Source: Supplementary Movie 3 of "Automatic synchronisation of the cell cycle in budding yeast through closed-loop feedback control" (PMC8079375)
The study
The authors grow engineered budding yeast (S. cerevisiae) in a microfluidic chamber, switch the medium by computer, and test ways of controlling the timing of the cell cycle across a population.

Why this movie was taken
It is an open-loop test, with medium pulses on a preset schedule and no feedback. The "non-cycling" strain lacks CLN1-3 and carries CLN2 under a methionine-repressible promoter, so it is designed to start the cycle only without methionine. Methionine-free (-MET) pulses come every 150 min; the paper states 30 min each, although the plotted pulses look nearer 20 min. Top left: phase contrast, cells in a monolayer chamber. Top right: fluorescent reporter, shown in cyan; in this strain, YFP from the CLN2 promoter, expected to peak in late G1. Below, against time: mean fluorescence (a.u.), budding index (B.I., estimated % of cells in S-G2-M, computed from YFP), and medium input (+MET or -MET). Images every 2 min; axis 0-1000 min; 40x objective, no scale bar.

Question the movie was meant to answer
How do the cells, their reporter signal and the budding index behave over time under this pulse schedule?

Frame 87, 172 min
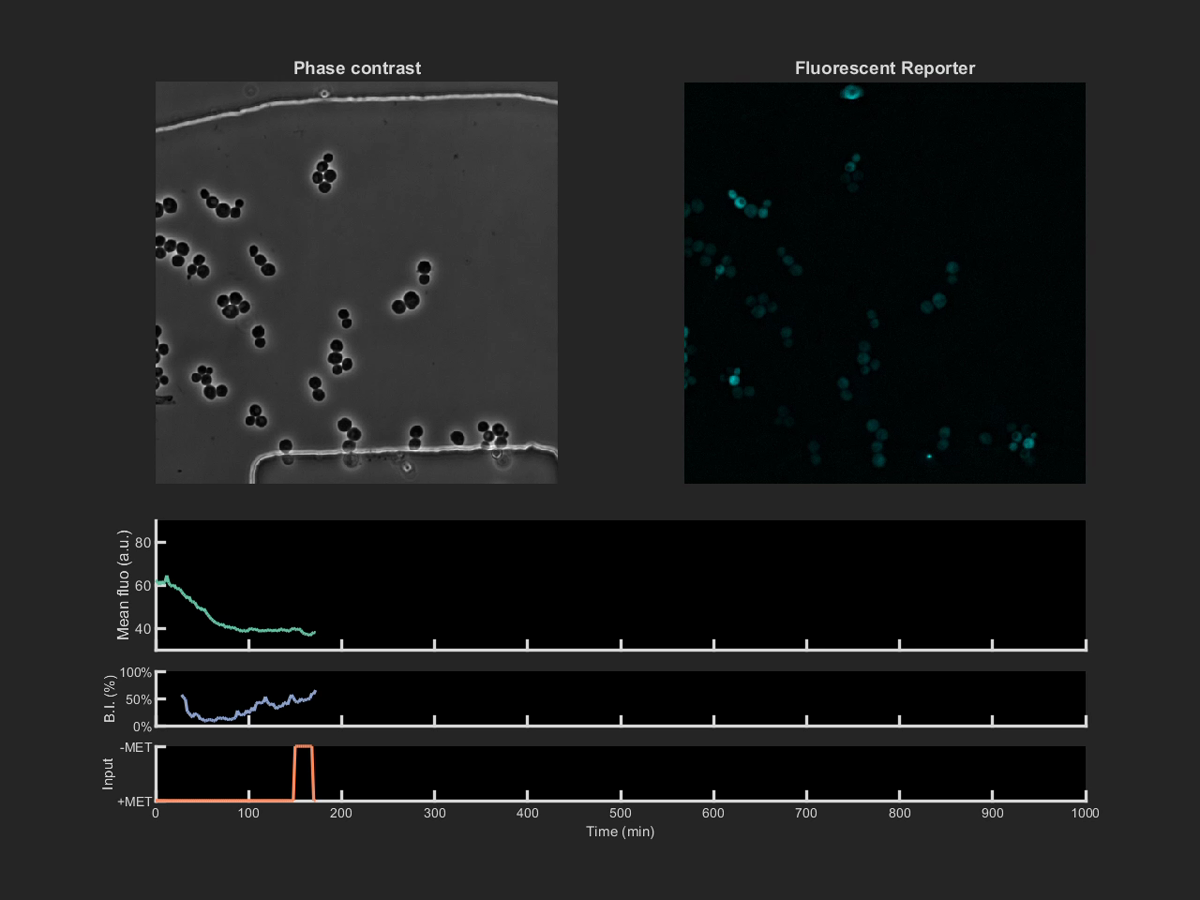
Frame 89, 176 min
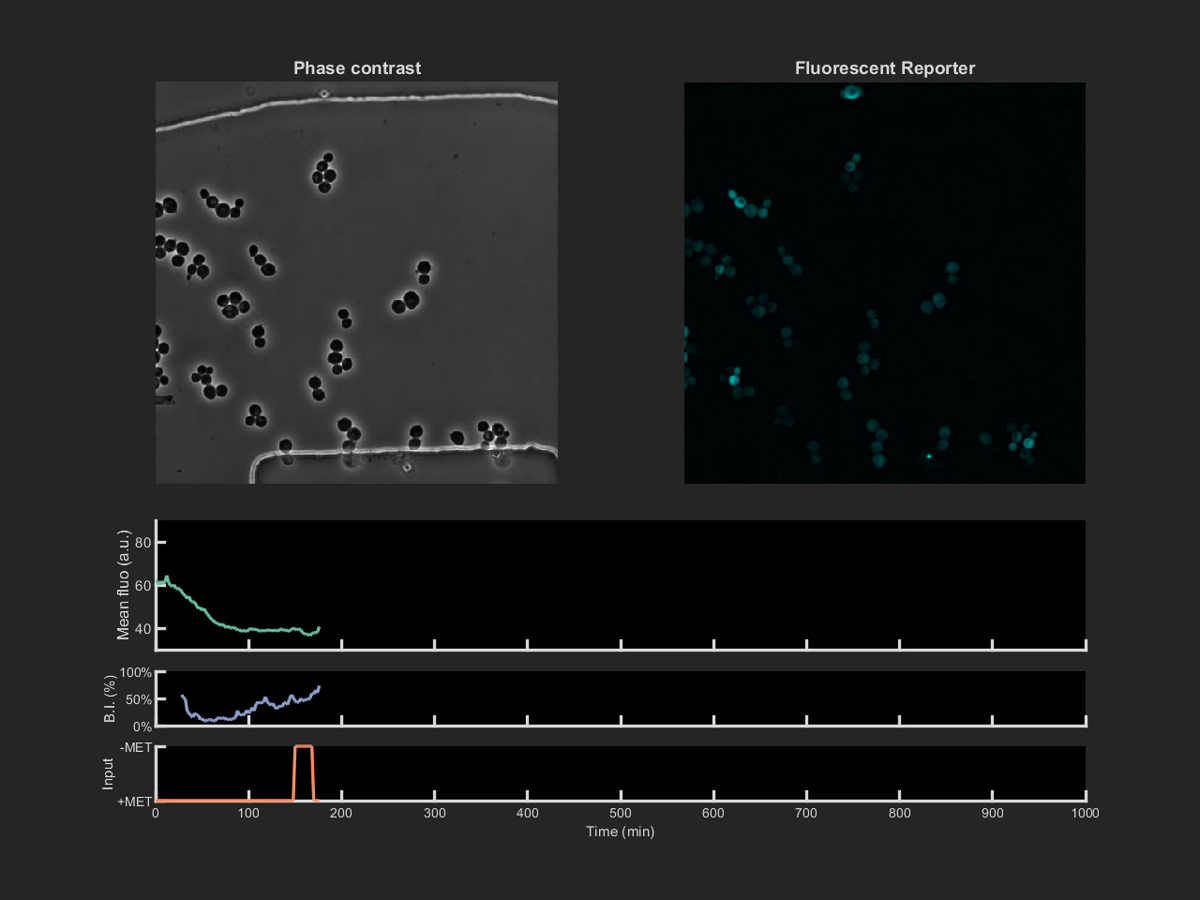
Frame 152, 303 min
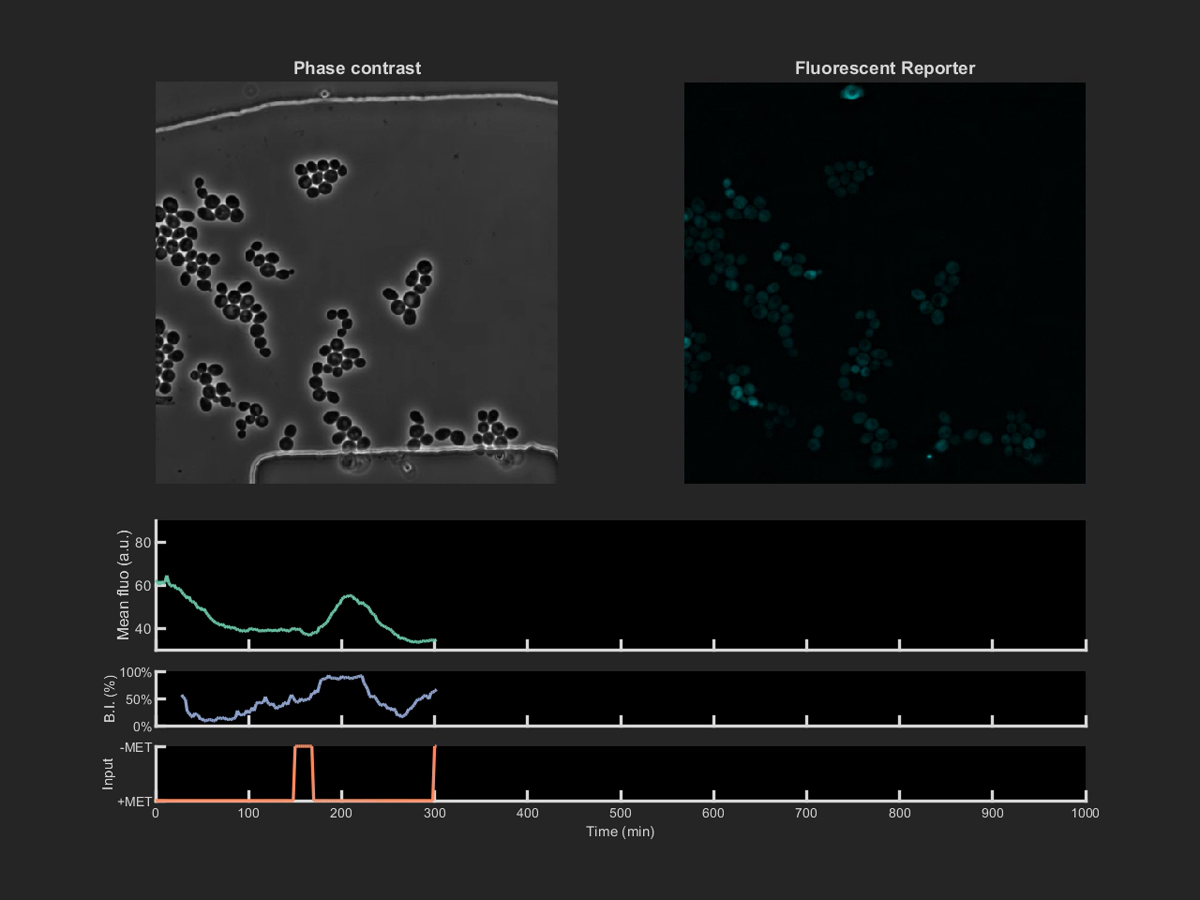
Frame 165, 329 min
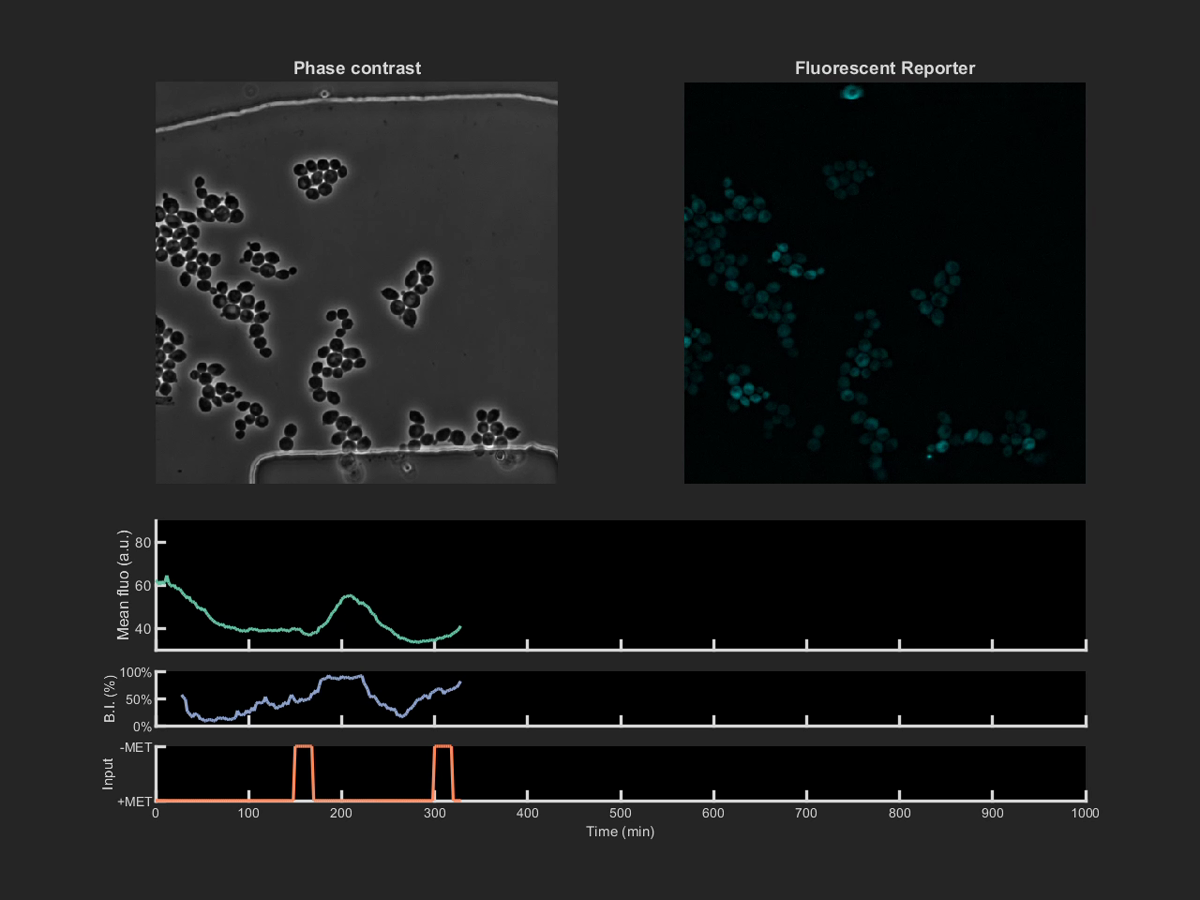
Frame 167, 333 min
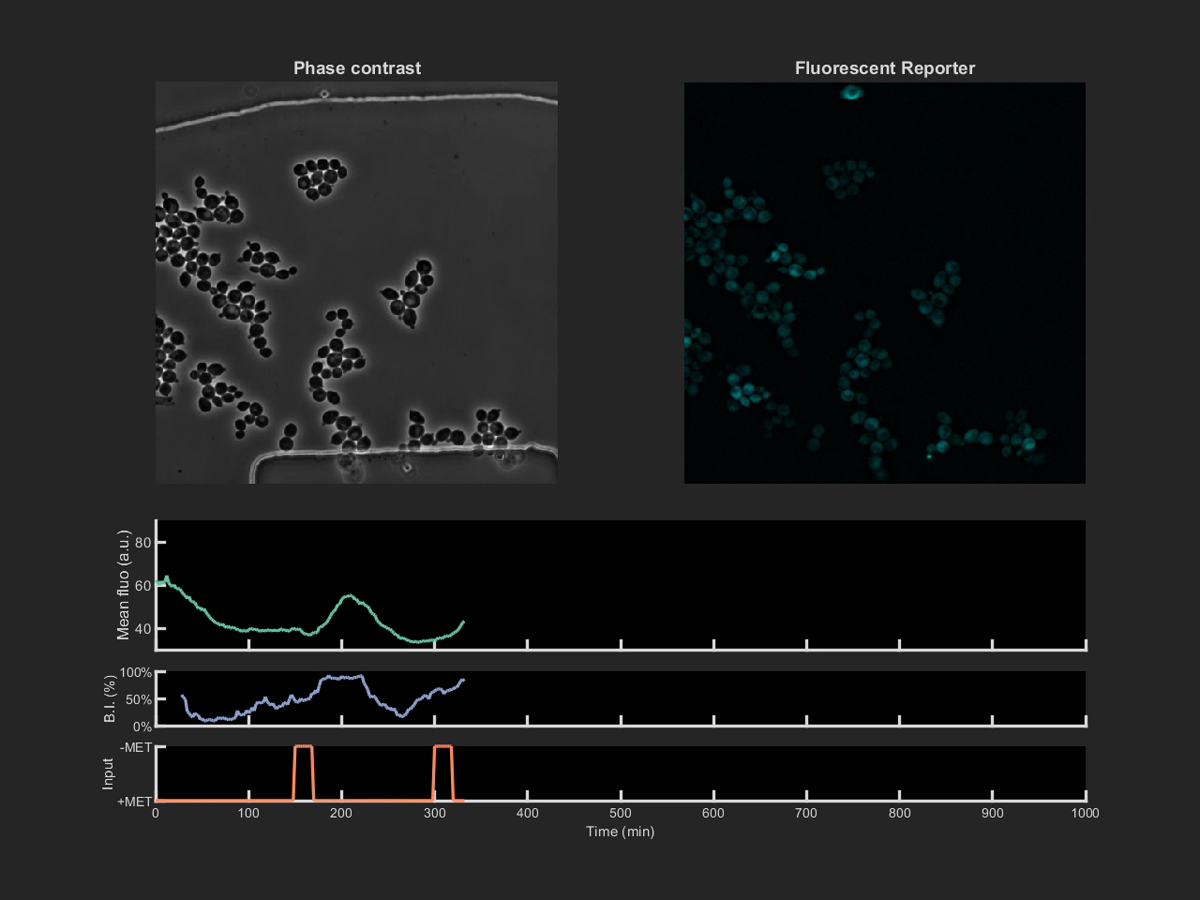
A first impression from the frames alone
Escape from the methionine block may recur in the same families about one cycle later. A cell in the lower-left group is among the brightest by 142-176 min, before or too early for the first pulse to act. The same group again holds one of the brightest cells at 303-333 min, when the second pulse has barely begun. The lower-wall group is also bright at 142-176 min and has a comparatively bright cell at 313-333 min. The upper-left trio, also an early escapee, is not prominent at 303-333 min, so recurrence is not universal. If lineage explains this, some families keep a phase lead or a higher leak of MET-driven CLN2 through a forced cycle, so the pulses would entrain them without erasing their lead. Two or three groups could also match by chance.

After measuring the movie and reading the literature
Early-starting yeast cells did not start early again
In one movie, seven engineered yeast cells began dividing before they were told to, but none of the 19 followed cells from their direct lines was early in the next round, so the apparent repeat came from other members of the same clumps.

Two tests come first. The mechanism proposed, inherited leak of MET-driven CLN2, could not be tested: there is no Cln2 or MET3 reporter. Nor could the pattern be repeated: the two other movies opened lack two long blocked gaps. What follows is one movie and two gaps.

The strain should leave G1 only when methionine is withdrawn. The first reader saw groups with early bright cells before pulse 1 that again held bright cells as pulse 2 began.

The early cells are real: 7 of 57 founders raise their YFP before pulse 1 could act, and several visibly bud. The named lower-left and lower-wall groups do look bright again.

Following cells breaks the link. In the lower-left group, the early cell shows no rise at 302 min and rises at 332 min. The cells bright at 292-314 min are two members that were dim and flat before pulse 1, and a new daughter of one of them. At the lower wall the same cell is bright twice, but it had stayed bright throughout and rises at about 318-326 min, a lead of some 10 min at most. Brightness persists in single cells (rho 0.52); early rise does not (rho 0.01; n=56).

Counted over trackable cells, 0 of 48 founders were early in both gaps (0.7 expected). With parentage corrected, 0 of 19 tracks in direct lines of gap-1 starters were early in gap 2, against 12 of 94 others (p=0.21). That zero is compatible with a rate up to 15%, so it shows no excess, not a deficit. Two of 20 clumps held both kinds, about what chance gives. Five of the 7 starters could be timed at pulse 2: 332-344 min, against a median of 336 min in others. Whether the pulse resets them or they wait for it is not separated.

Results against a clean null: cell 48's possible small lead, and cell 4's daughter and its bud, bright at 238 and 266 min, out of step for one cycle before joining the rest at 340 min.

Gap-2 starters do cluster by clump (p=0.009 after removing doubtful tracks), but founders alone do not (p=0.22-0.35), and shared place is not separated from shared descent.

The paper names leak for divisions after 6 h and plots rising budding index between pulses, without families. Coherent driving by MET3-CLN2 pulses in this genotype was already shown (PMC2194624), and leak-driven Start was modelled (PMC2797597). The specific claim met its own refutation condition in its clearest group; little of note remains.

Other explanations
1. Inherited lead or leak carried to pulse 2 (the first reader; about 7%). For: groups bright twice; cell 48's possible slight lead; line of cell 4 off phase until about 270 min. Against: 0 of 19, 0 of 48, rho 0.01, pulse-2 onset equal. A weak effect is not excluded.
2. Persistent brightness rather than timing (about 80% for cell 48; not for the lower-left). For: level rho 0.52, plateau before its rise. Cause unknown.
3. Relatives act alike within one gap but not across gaps (about 35%). For: gap-2 same-clump pairs 12 v 3.3 expected, p=0.001; 6 v 1.4, p=0.009 after removing possible fragments and edge. Against: founders only p=0.22-0.35 in gap 2 and 0.18 in gap 1; half-rise times no more alike within clumps, p=0.85 and 0.41; mother, bud and neighbour share place as well as descent.
4. Display or dim-frame artefact: rejected; signals last tens of minutes and come with buds.

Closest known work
PMC2194624 (opened, passages), nearest: same cln1-3 MET3-CLN2 trigger with pedigrees; periodic pulses drive coherent cycles across the cluster. No family-level escape test in the passages read. PMC2797597 (opened, passages): same genotype, single-cell; G1 block between pulses, and a model in which leak fires the Start feedback. PMC4016136 (opened, passages): return maps of budding relative to successive pulses, cln3 MET3-CLN2 background. Charvin 2009 PNAS, cited there: could not be opened. Left as new: only a small null count on recurrence of early Starts, not a finding.

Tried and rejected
Same-cell, direct-line and clump recurrence (no excess); half-rise time cycle 1 v cycle 2 in founders (rho -0.30, p=0.15, n=25); within-clump similarity of half-rise times (p=0.85, 0.41). Left-edge cell 70 appeared early twice; its gap-1 trace appears to be neighbour signal at the frame edge and its ancestry is cut off, so it is unresolved and excluded. First lineage count (0 of 16 v 13 of 106) had two wrong parents (buds 79, 82); redone in a check. Cells 45 and 48 had lost tracks and were scored from manual regions. Failed pulse and curve digitising: checks.

